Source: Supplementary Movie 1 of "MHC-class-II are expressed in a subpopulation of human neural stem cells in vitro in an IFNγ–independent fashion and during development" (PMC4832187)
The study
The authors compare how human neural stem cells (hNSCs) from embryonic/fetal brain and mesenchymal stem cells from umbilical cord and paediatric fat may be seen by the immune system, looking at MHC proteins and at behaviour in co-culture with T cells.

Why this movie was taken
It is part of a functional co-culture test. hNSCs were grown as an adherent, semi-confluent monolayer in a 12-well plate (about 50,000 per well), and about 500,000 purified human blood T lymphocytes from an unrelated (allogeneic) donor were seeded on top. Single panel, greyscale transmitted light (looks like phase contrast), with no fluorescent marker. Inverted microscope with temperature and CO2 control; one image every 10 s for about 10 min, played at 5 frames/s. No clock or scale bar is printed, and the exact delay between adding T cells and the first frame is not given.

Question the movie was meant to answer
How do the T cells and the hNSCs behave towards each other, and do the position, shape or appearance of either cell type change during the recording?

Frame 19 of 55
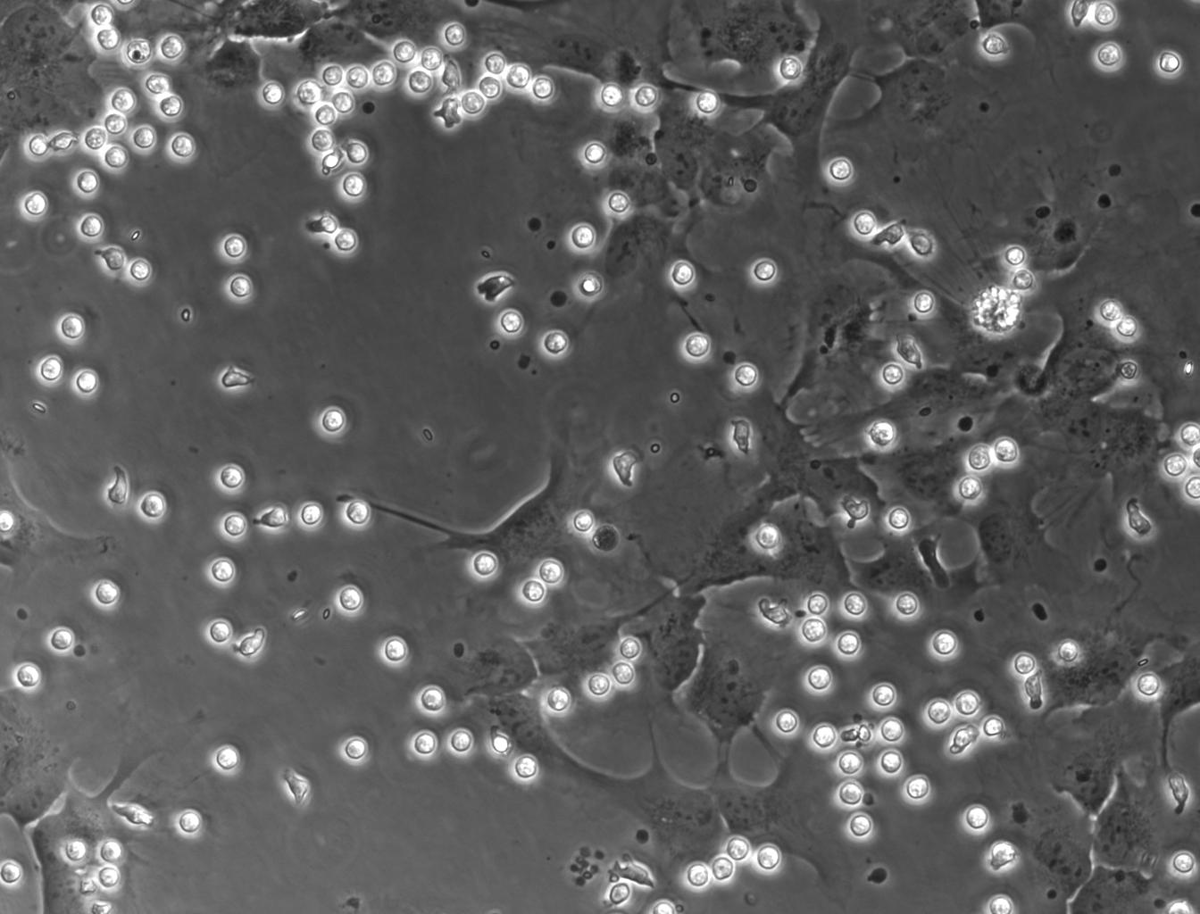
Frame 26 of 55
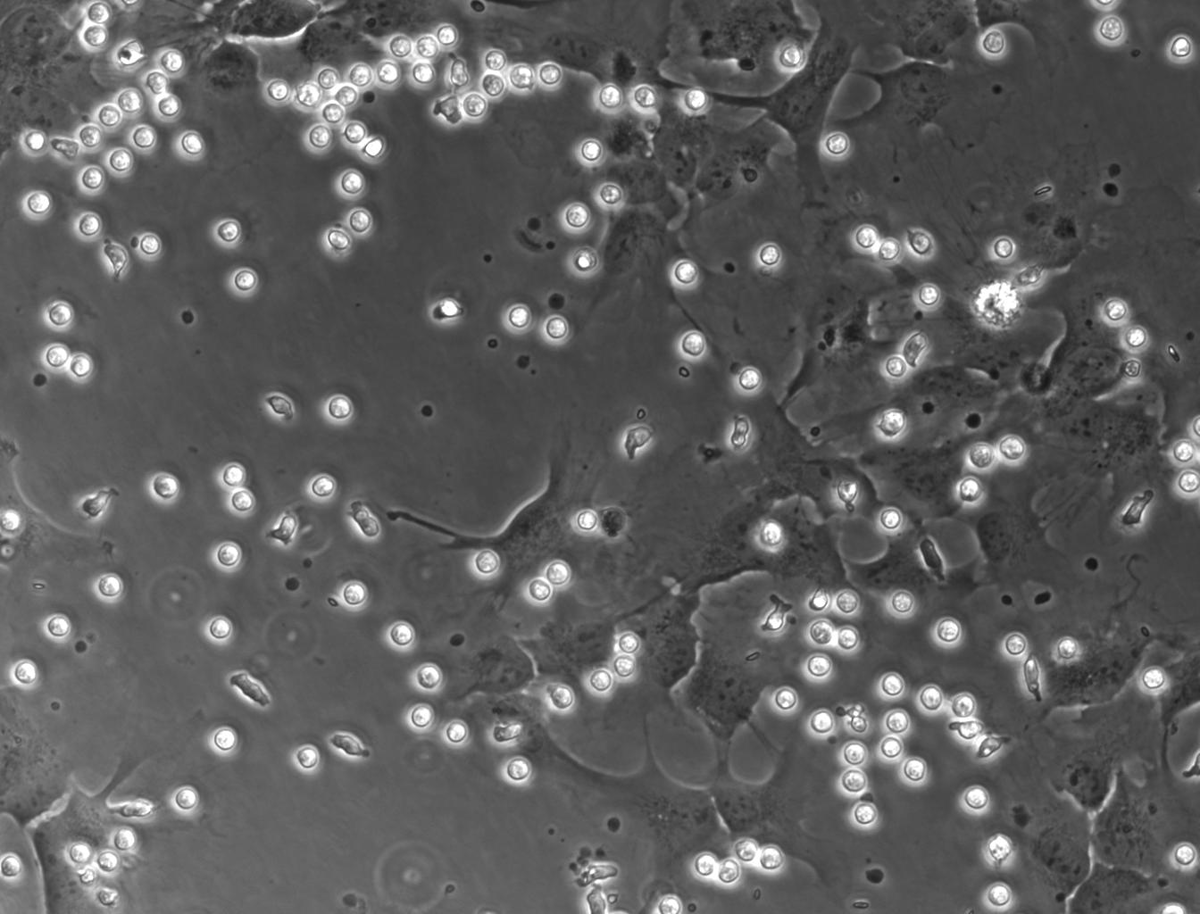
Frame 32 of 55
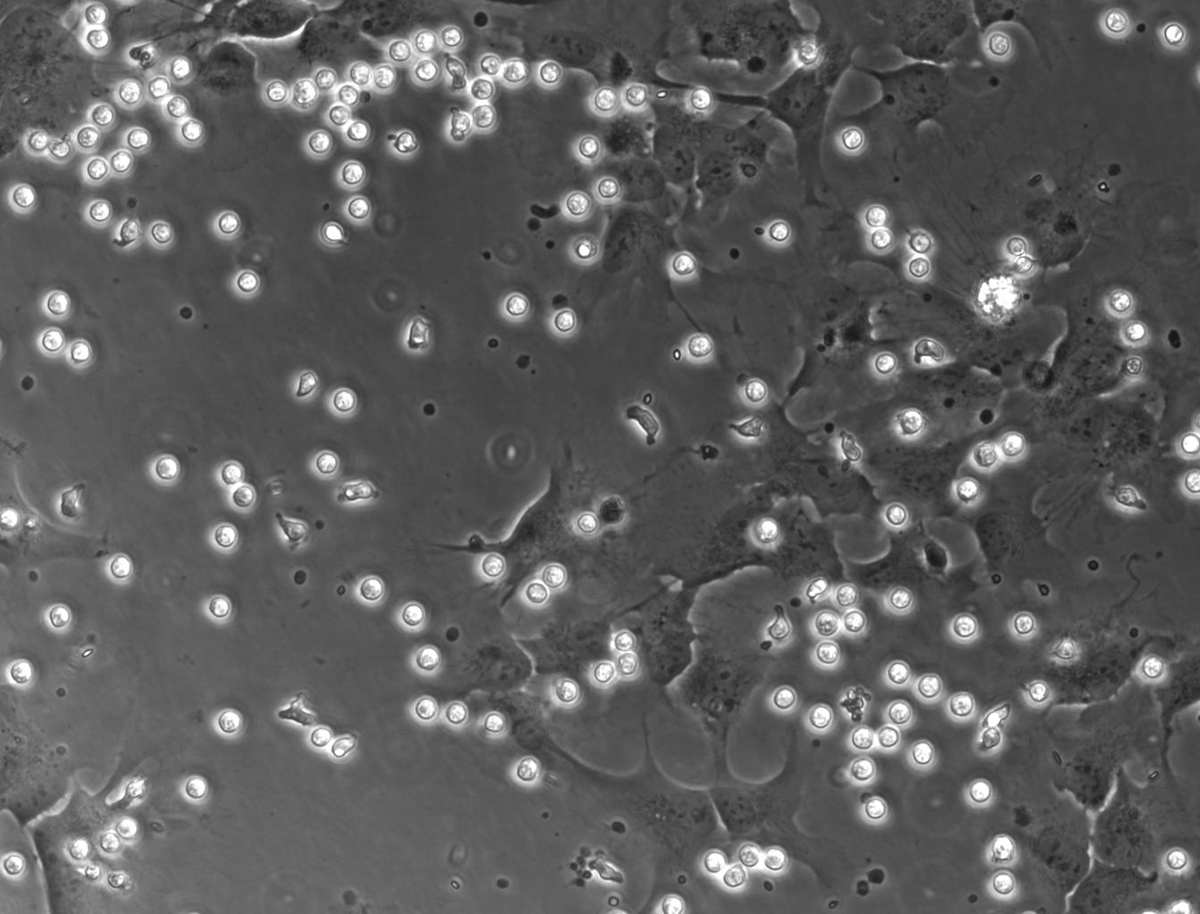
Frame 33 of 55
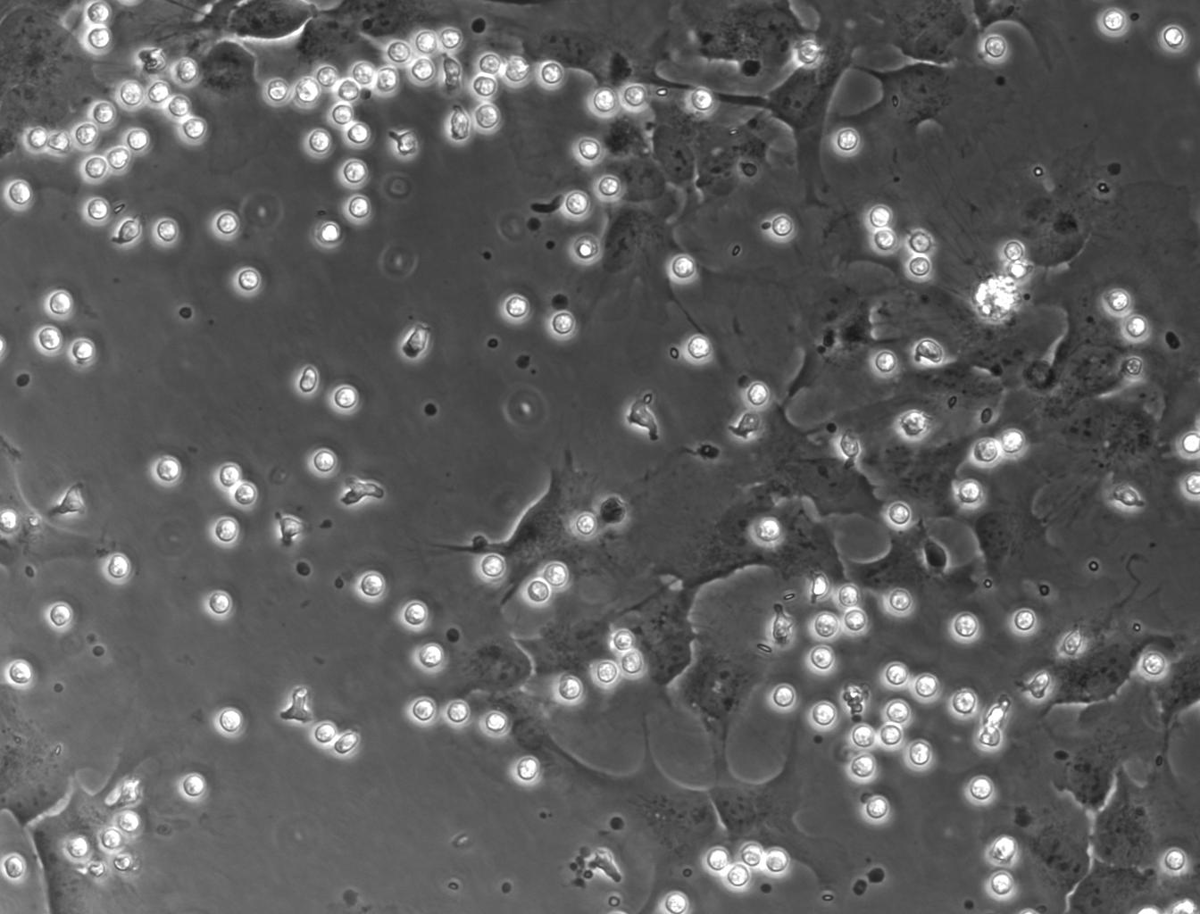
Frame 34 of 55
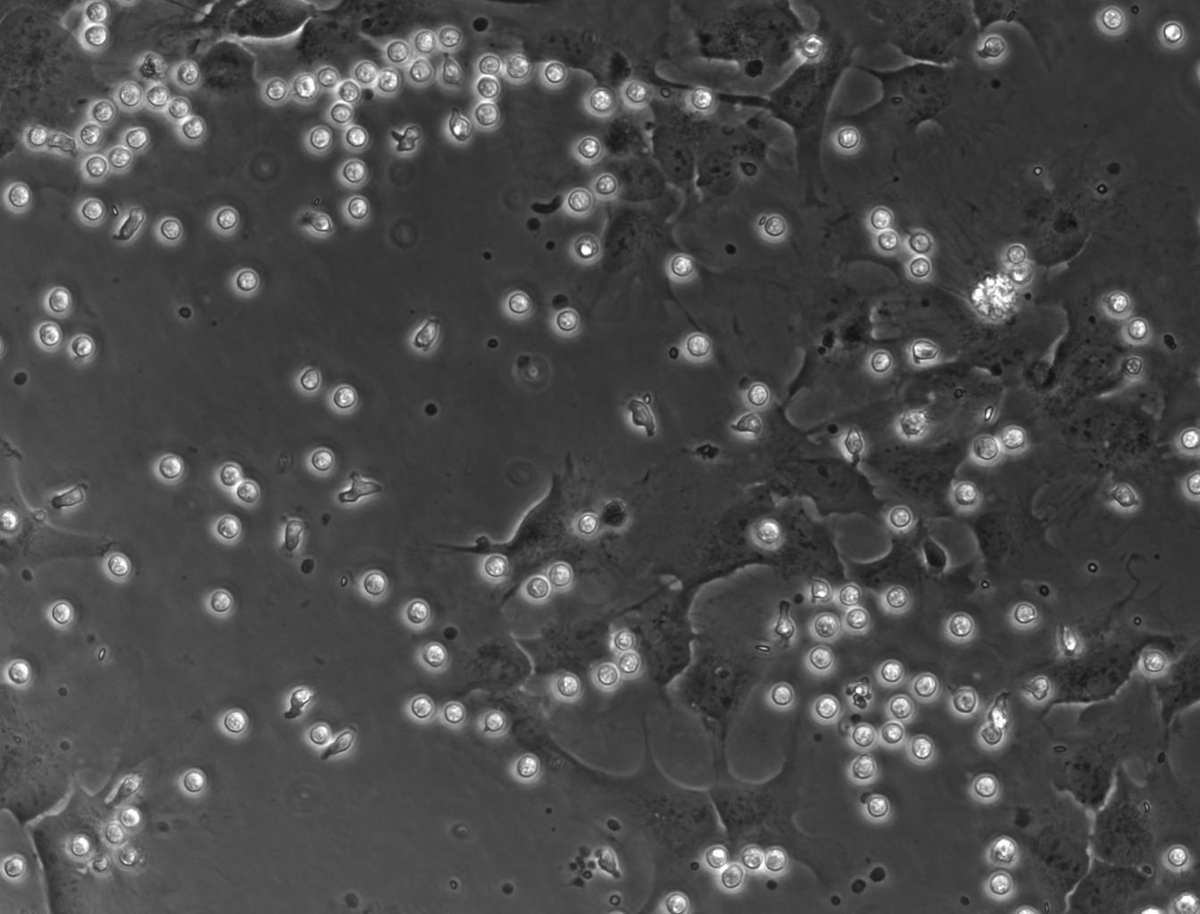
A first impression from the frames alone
A stem cell fails in steps: slow creep, rapid process withdrawal, pause, then whole-cell collapse into a lasting spiky ball. Seen: the process tip creeps inward, shortens greatly by about 30, then changes little through 35. The body peels from 35-36 and is a refractile ball with a ragged fringe by 38-39, still there at 55. Round T cells move with it. Known: successive adhesion failure under actomyosin tension gives stepwise retraction. Inference: a pause before total collapse suggests discrete adhesion thresholds rather than a steady contraction ramp. T-cell signalling, phototoxic or handling stress, and prior damage all remain possible, and the spiky surface does not identify apoptosis.

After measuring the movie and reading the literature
Shrinking stem cells do not pause; one recovers
A neural stem cell covered with foreign T cells pulls in its long arm and rounds into a rough ball without its body edge stopping on the way, and in the paper's longer movie one stem cell that became a similar ball appears to flatten out again, so this shape alone does not show that the cell has died.

What cannot be told comes first. The paper's files hold no stem-cell movie without T cells, no viability dye and no contractility inhibitor, so the cause of the shrinkage, its mechanism and the cell's survival are untested. I tracked one stem cell in the main movie and one in Movie 2.

In the main movie a stem cell draws in its long process and rounds up under allogeneic T cells. This is not drift or a splice. The tip is steady to about frame 15, then creeps; a T cell rests against it and polarises as it lets go. A dark bulb then runs 11-20 px per 10 s in frames 26-31 and slows to 3-4 px by 32-35. The body collapses at 36-39 into a rough bright ball that remains at 55.

The slow-fast-slow tip is therefore real, but a whole-cell pause is not. The bulb slows where it meets the body. During that interval 3 of 3 readable positions on the body edge keep moving, and 2 of 3 are at their fastest, about 3.3 px per frame. The edge is not a perfect ramp: one position slows earlier and one does not speed up. In Movie 2 the one informative cell also shows no stop before rounding. Partial loss of adhesion is known to trigger contractile rounding in HeLa cells (PMC10165398); that is an analogy, not a test.

'Lasting' is also uncertain. The main clip ends under three minutes after the ball forms, and neither of its 2 balls re-spreads. In Movie 2 the 1 ball followed longer does: its rim fades from about 265 to 110 while the brightest objects stay at 250-265, and a scalloped sheet surrounds it from about frame 184. Against this, its core moves toward a neighbour, focus changes, and the radial profile shows no clean spreading front far out. I put flattening at 0.8.

The source says shrunken cells 'then died', citing Fig. 4A. That figure ends at 17 min with this ball; the movie goes on to its flattening. One cell cannot test the paper's 30.9%, and others may have died. Reversible rounding of human neural progenitors is already known with lipid mediators (PMC2621239). What is left as new is one such case under T cells. Adipose cells in Movie 3 stay spread, which fits the paper but is not a matched control. Medium-only addition, a death dye and a longer recording would decide.

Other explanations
1. Discrete adhesion thresholds with a pause (first reader). For: slow-fast-slow tip; slowing of one edge column at 25-30. Against: edge keeps moving in the tip's pause. Local release of the tip at 24-26 is plausible, but one tip cannot show thresholds. 0.15.

2. Killing by T cells (the paper). For: T cells touch both hNSCs; ADSCs in Movie 3 keep their shape; both main-movie balls remain round to the end, including one already round at frame 1. Against: 1 of 1 ball followed long enough flattens again. Lethal within the recording for the main cell: 0.2.

3. Non-lethal signalling from T cells, contact or soluble. For: T cell polarises at the tip as it releases, one event. Against: slow creep in the Movie 2 kymograph seems to precede first contact at about 33-36, but low contrast and focus change weaken this. 0.35.

4. Handling: fluid addition, factors carried over with T cells, light or temperature. For: LPA-type factors round human neural progenitors transiently (PMC2621239). Against: ADSCs were also handled and stay spread, though a different cell type in other culture conditions. 0.35. Rivals 3 and 4 cannot be separated here.

5. Mitotic rounding: no division seen, rough surface, asymmetric withdrawal. About 0.05.

6. Imaging artefact: drift, splice and repeats excluded for the main sequence.

For re-spreading: neighbour's sheet sliding under a persisting ball, about 0.15; focus alone, about 0.05.

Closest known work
Nearest: PMC2621239 (opened, passages): human neural progenitors retract and round transiently with LPA/S1P, blocked by ROCK inhibitor, and recover; it cites neural lines rounding at 5 min and recovering by 20 min. Same: reversible rounding of neural progenitors. Differs: peak about 5 h, no T cells. Left as new: one hNSC rounding and flattening again while T cells are present.

PMC4832187 (source, opened, passages): same cells and shrinkage; calls it death, gives no kinetics in the passages read.

PMC10165398 (opened, passages): interphase HeLa cells round over about 15 min after partial adhesion loss, ROCK-dependent, with retraction fibres, and can re-spread. Differs: enzyme treatment, no T cells.

PMC6414319 (opened, passages): dynamic blebbing of human ES cells is distinct from apoptosis; differs: passaging.

PMC8100528 (opened, passages): T cells on human astrocytes and neurons; no matching target recovery in the passages read.

PMC4319716 (abstract opening only): hNSC-PBMC co-culture reporting cross-talk, including more proliferation and differentiation of hNSCs.

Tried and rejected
Thresholded tip tracking failed where a T-cell halo crossed the process (frames 11-24); tip positions there are by eye. Template tracking on cells gave poor matches, so substrate marks were used. Texture area in Movie 2 mixed in T cells. Background fine contrast as a focus test in Movie 2 (11.0 falling to 2.6-3.4) is not clean: the box can hold T cells and debris; it is compatible with defocus. Its radial profile shows no clean outward-moving edge on the left beyond r=55 px (means 84.5-90.5 throughout), so the sheet rests on images, with a bright edge near r=35-70 only after about 195. The second ball in main is round from frame 1 to 55; flat sheets near it could not be assigned to it. Movie 3 frame 1 is a frame-order fault. No statistics: one tracked cell per hNSC movie.

